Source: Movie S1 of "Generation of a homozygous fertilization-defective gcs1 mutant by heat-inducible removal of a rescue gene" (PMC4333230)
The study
GCS1 is a sperm membrane protein known to be needed for gamete fusion. Its mutants are normally kept as heterozygotes (gcs1/+), whose pollen is a mix of wild-type and mutant. The authors use a heat-inducible Cre-loxP system to remove a GCS1 rescue transgene and study the sperm of the resulting plants.

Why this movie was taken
It is the comparison case, with pollen from a gcs1/+ plant. In a semi-in vivo assay, pollen tubes grow out of a cut style towards excised ovules on medium. HTR10-mRFP (shown magenta) labels sperm nuclei; H2B-GFP (green) labels nuclei of the female gametophytic cells. Single panel; each image is a maximum projection of seven planes 3 µm apart, taken every 5 min, starting about 6 h after pollination. The printed clock runs from 0 to 60 min; 0 min is the last frame just before pollen tube discharge. Arrowheads mark the sperm nuclei being followed. The matching figure notes that sperm of another pollen tube are also in view. No scale bar.

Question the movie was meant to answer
How do the marked sperm nuclei behave inside the ovule over time, relative to the female nuclei?

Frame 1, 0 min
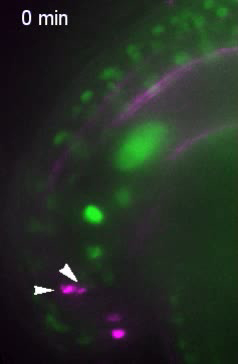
The system is an Arabidopsis ovule about to receive sperm. Its embryo sac holds two synergids at the micropylar entrance, an egg cell and a large central cell. Normally a pollen tube is attracted by the synergids and bursts into the receptive one, releasing two non-motile sperm cells near the egg-central cell boundary. One fuses with each, and the sperm nuclei then migrate to the female nuclei. GCS1 on the sperm membrane is needed for gamete fusion. Pollen from a gcs1/+ plant carries either allele, so this tube's genotype is not apparent yet; the test is whether its sperm nuclei join the female nuclei or stay apart.

Now the sperm are still cargo inside a tube that has not discharged. The two marked HTR10-mRFP nuclei lie almost touching at the micropylar end, short of all the prominent H2B-GFP nuclei, consistent with the paired transport of sperm. The largest female nucleus, deeper in the sac, is probably that of the central cell; the smaller ones nearer the micropyle probably belong to the egg and synergids, but position alone does not securely identify each. A second sperm pair nearby comes from another tube, so two tubes have reached this ovule's entrance region.

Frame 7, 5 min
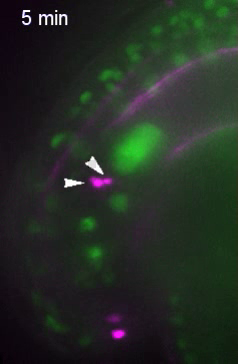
The pollen tube has discharged, delivering its two sperm deep into the embryo sac. Within one 5 min interval, the marked HTR10-mRFP nuclei passed the smaller micropylar nuclei and stopped beside the probable central cell nucleus, near the expected egg-central cell boundary. They still lie side by side. Plant sperm cannot swim, so the outflow of pressurised tube cytoplasm probably carried them; live imaging elsewhere shows that this transport takes seconds, too fast to resolve here.

The formerly brightest small female nucleus lost more than half of its peak H2B-GFP signal and was displaced toward the micropyle by most of its own diameter, while the neighbour nearer the micropyle kept its place and brightness. This fits collapse of the receptive synergid at discharge, known from other work (PMC4160995), though a change of depth could contribute. In the paper's gcs1 movie one of two such nuclei also dims at discharge, so this female response would not depend on GCS1. The faint nucleus nearest the sperm, itself shifted a little toward the micropyle, is probably the egg's.

The other tube's sperm have not moved, so that tube has apparently not discharged. Arrival shows only delivery: fusion, and hence the GCS1 genotype, remains untested because neither sperm nucleus has joined a female nucleus.

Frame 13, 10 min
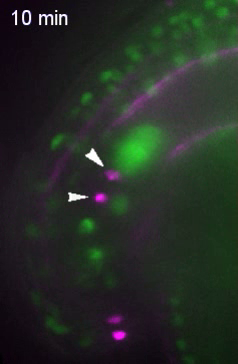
The two sperm have parted, each nucleus now heading to a different female partner, as expected once double fertilization is under way. One HTR10-mRFP nucleus has reached the edge of the probable central cell nucleus. The other has moved back toward the micropyle and lies beside the faint, probable egg nucleus, but neither has clearly merged with its neighbour.

Sperm cannot swim and the discharge flow appears spent, so these opposed moves suggest that both have fused and that the female cells are now drawing the nuclei inward. In other work, sperm pause for several minutes before fusing, and actin in the female cells then carries their nuclei. Membranes and actin are unlabelled here, so functional GCS1 is likely but unproven; unfused sperm drifting apart is still possible.

The nucleus near the central cell is dimmer and more diffuse, perhaps because its chromatin is starting to loosen, though a change of depth could look similar. The second tube's sperm remain at the entrance.

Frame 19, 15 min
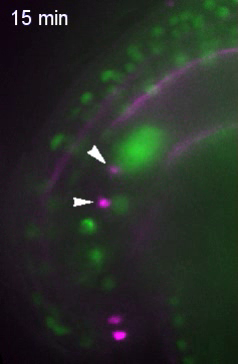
The two sperm nuclei keep closing on separate female nuclei, in the approach that precedes nuclear fusion (karyogamy). The egg-side HTR10-mRFP nucleus has moved further toward the micropyle and now nearly touches the probable egg nucleus, closing most of the gap seen at 10 min. Its sibling has edged the other way and stays against the probable central cell nucleus, so the pair is further apart. In other work, such migration in different directions is taken as the sign that both plasma membranes have fused (PMC9909283), and in the paper's gcs1 movie the delivered sperm stay together where they landed. Continued movement therefore favours fusion with both female cells and a GCS1-positive tube, though nuclear contact in projection is not proof.

The central-cell-side nucleus is clearly fainter, while the egg-side one stays compact and bright. It has dimmed without enlarging, so loosening of its chromatin is not yet shown; a depth shift or loss of label could dim it, and one of the unfused gcs1 sperm also dims earlier than its sibling.

The small female nucleus that dimmed at discharge has regained part of its H2B-GFP signal, now brighter along one side. That weakens dimming alone as evidence that its cell is the degenerating synergid, and suggests that a depth change contributed. The second tube's sperm have not moved.

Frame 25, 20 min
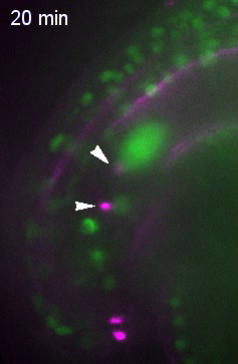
The central cell is taking up its sperm nucleus ahead of the egg. The HTR10-mRFP nucleus on that side has moved a little further inward, so its faint signal now blurs into the edge of the large H2B-GFP nucleus. Its signal has halved again, this time with some spreading, while the egg-side sibling keeps its brightness and the fainter member of the second tube's undischarged pair has brightened. This argues against general bleaching, but the brightening shows that depth changes do alter the signal near the micropyle. Probably karyogamy is starting and the compact sperm chromatin is loosening. Fading alone would not show this, because one of the unfused sperm in the paper's gcs1 movie also fades before its sibling; the inward movement is the stronger evidence. Overlap in projection does not prove that the nuclear envelopes have joined.

The egg-side nucleus stays compact and pressed against the probable egg nucleus, with no clear spread of its label. Two sperm nuclei behaving differently beside different female nuclei fits gamete fusion by GCS1-positive sperm. The persisting micropylar nuclei show no clear change.

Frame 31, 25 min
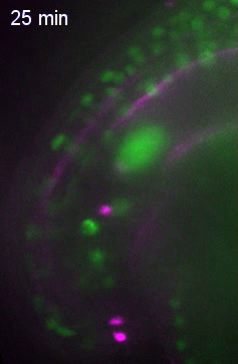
The central cell is now drawing its sperm nucleus into the outline of its own nucleus. The HTR10-mRFP signal, which blurred against the edge at 20 min, now overlaps the H2B-GFP signal as a small pale patch at the micropylar tip of the large nucleus. The gap closed from both sides, because the sperm signal moved inward while the central cell nucleus shifted slightly toward it. This is what early karyogamy should look like: in other work the nuclear envelopes join, outer membrane and then inner, without breaking down (PMC7586128; PMC10609895). The patch is still confined to one spot, so mixing is not yet evident, and a sperm nucleus lying above or below the larger one could look the same in projection.

The egg-side nucleus remains a distinct, compact body against the probable egg nucleus. It is slightly dimmer but no larger, so its chromatin shows no clear loosening. The second tube's sperm still wait at the entrance.

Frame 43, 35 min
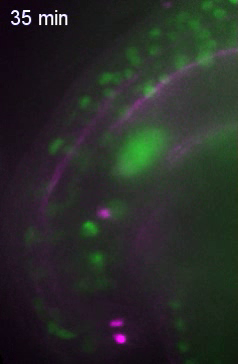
The central cell nucleus is now absorbing the paternal nucleus. Its HTR10-mRFP patch, still a distinct spot at 25 min, broadened and paled within the micropylar tip of the nucleus by 30 min and is barely separable from the H2B-GFP by 35 min. Fading in place, without moving back out, fits fused nuclear envelopes and sperm chromatin decondensing into a larger volume. Removal or replacement of the HTR10 histone, known from other work on fertilised cells, could also contribute; the label cannot separate these.

The egg is following later, and its own nucleus is beginning to move. Between 30 and 35 min the probable egg nucleus shifts toward the sperm nucleus, which itself hardly moves, and their edges now overlap. The sperm nucleus held its brightness to 30 min, then lost about a third by 35 min without clearly enlarging, so loosening of its chromatin is possible but not shown.

Fading alone is weak evidence, because unfused sperm in the paper's gcs1 movie also start to dim by about 35 min, staying where they were delivered. Joining of two different female nuclei is what favours gamete fusion, and thus functional GCS1. The second tube's undischarged sperm remain compact and bright at the entrance.

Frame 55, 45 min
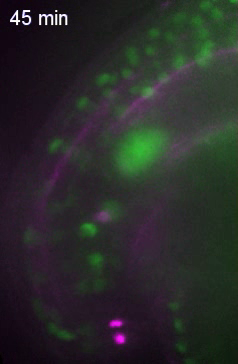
The egg is now closing on its sperm nucleus, which is losing its compact form. Since 35 min the probable egg nucleus has moved toward the micropyle by about a third of its diameter, while the sperm nucleus barely shifted; the far edge of the egg nucleus moved too, so this is displacement rather than swelling. Actin in the egg may drive it, but no cytoskeleton is labelled.

The HTR10-mRFP signal paled and broadened by 40 min, and by 45 min it is a faint, soft-edged patch nearly twice its earlier area, overlapping the egg nucleus a little more. The spreading fits paternal chromatin decondensing as karyogamy proceeds. The total signal has also fallen by about half since 30 min, more than dilution alone would explain, so HTR10 removal, bleaching or depth probably contributes. The patch remains off to one side, so the two chromatin sets have not visibly mixed.

In the central cell, the paternal patch at the micropylar tip has fallen to a bare trace. Its sperm chromatin has probably dispersed through the larger nucleus, with the label diluted or removed.

The second tube's undischarged sperm are still bright and compact. That contrast does not by itself show GCS1 function, because delivered sperm in the paper's gcs1 movie fade over the same period without moving apart.

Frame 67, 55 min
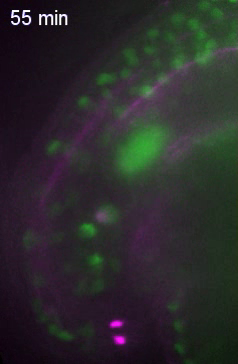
The egg nucleus is now taking the paternal nucleus within its own outline, reaching the stage the central cell showed at about 25 to 35 min. At 45 min the HTR10-mRFP patch still protruded from the side of the probable egg nucleus. By 50 min it overlapped more, and by 55 min the two form one rounded body with the faint sperm label confined to its micropylar side. The egg nucleus again did most of the moving, slipping over a patch that stayed nearly still and kept its enlarged size. This fits joined nuclear envelopes with chromatin not yet spread throughout, so karyogamy looks advanced but mixing incomplete; overlap in depth cannot be excluded.

In the central cell, no separate paternal patch has returned, and the nucleus is otherwise unchanged apart from slow dimming of its H2B-GFP.

The second tube's sperm remain bright, compact and undischarged. With both delivered nuclei now inside the outlines of different partners, successful double fertilization by GCS1-positive sperm is the most probable reading.

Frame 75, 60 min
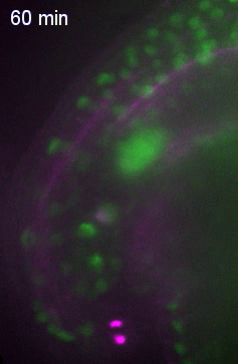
The egg is still working through its sperm chromatin, now only slowly. The HTR10-mRFP patch is slightly fainter and softer than at 55 min but keeps to the same micropylar side of the probable egg nucleus and has not enlarged, so it is probably losing HTR10 or label, without paternal chromatin having spread throughout.

The central cell nucleus remains single, with no paternal patch and no sign of division. Two small H2B-GFP bodies persist on the micropylar side of the egg. The one that dimmed at discharge and partly recovered has been fading slowly again since about 30 min while its neighbour has not, which leaves the identity of the degenerating synergid unsettled.

Over the hour, the delivered sperm nuclei separated, joined different female nuclei and lost their compact form, the central cell's first, while the second tube's sperm stayed compact. In the paper's gcs1 movie the delivered pair also faded but stayed side by side where it landed, so separation and joining, rather than loss of label, are the signs of fertilization here. This is the expected course of double fertilization with functional GCS1, although the genotype is inferred rather than measured.

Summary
In flowering plants, a pollen tube delivers two non-motile sperm into the embryo sac, where one fuses with the egg cell and the other with the central cell. GCS1 on the sperm membrane is needed for these fusions, after which the female cells bring the sperm nuclei to their own. At 0 min, the marked HTR10-mRFP nuclei were paired at the micropylar end. Discharge carried them past the micropylar nuclei by 5 min, and by 10 min they had separated towards the probable central cell and egg nuclei. The central cell's partner overlapped its nucleus by 25 min, was barely separable at 35 min and only a trace by 45 min. The egg's partner stayed compact and bright until about 30 min, dimmed by 35 min and broadened from 40 min, while the egg nucleus moved toward it; it lay within the egg nucleus's outline by 55 min, with a faint patch remaining at 60 min. This fits sequential karyogamy and paternal chromatin decondensation, possibly with HTR10 removal. The second tube's sperm stayed compact at the entrance, apparently undischarged.

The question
After discharge, the marked sperm nuclei separate, approach different female nuclei and lose their compact form there. The movie answers clearly for nuclear behaviour: 0 to 10 min shows delivery and separation, 25 min shows one nucleus overlapping the central cell nucleus while the other still abuts the egg nucleus, and 45 to 60 min shows the egg-side merger. The paper's gcs1 movie sets the contrast: there the delivered sperm nuclei stay side by side where they landed. They also fade, one before the other, so separation and joining distinguish the two cases while fading does not. The movie answers only partly for mechanism. Membranes are unlabelled and the images are projections, so gamete fusion, envelope fusion and the GCS1-positive genotype are inferred. The egg-side label was still uneven at 60 min, so complete mixing was not seen. One ovule also cannot show how often gcs1/+ pollen behaves this way.

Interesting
The central cell's sperm nucleus entered and faded into its partner roughly 20 min or more before the egg's. The order of joining is clear here, but its cause is not: earlier plasma membrane fusion, a faster-remodelling cytoplasm or earlier arrival beside the nucleus could explain it. Membrane-fusion reporters with faster imaging, over many ovules, would separate these.

The probable egg nucleus moved towards its sperm nucleus from about 30 min, by roughly two thirds of its own diameter by 60 min, while the sperm nucleus and the neighbouring micropylar nuclei moved much less. Its far edge moved as well, so growth of the merged nucleus does not explain it. The egg may therefore help close the gap, perhaps through its actin cytoskeleton, which in other work carries sperm nuclei (PMC10609895). Confidence is moderate that the nucleus moved, since tilt could mimic this, and low on the cause. Three-dimensional tracking with egg-specific actin disruption would test it.

The second tube's sperm stayed at the entrance for the hour after the first discharge. The ovule may no longer trigger discharge, or that tube may have stalled or lie outside the sac. Confidence is high that they stayed but low on why. A tube-membrane marker and a synergid calcium reporter, with longer imaging, could distinguish these.

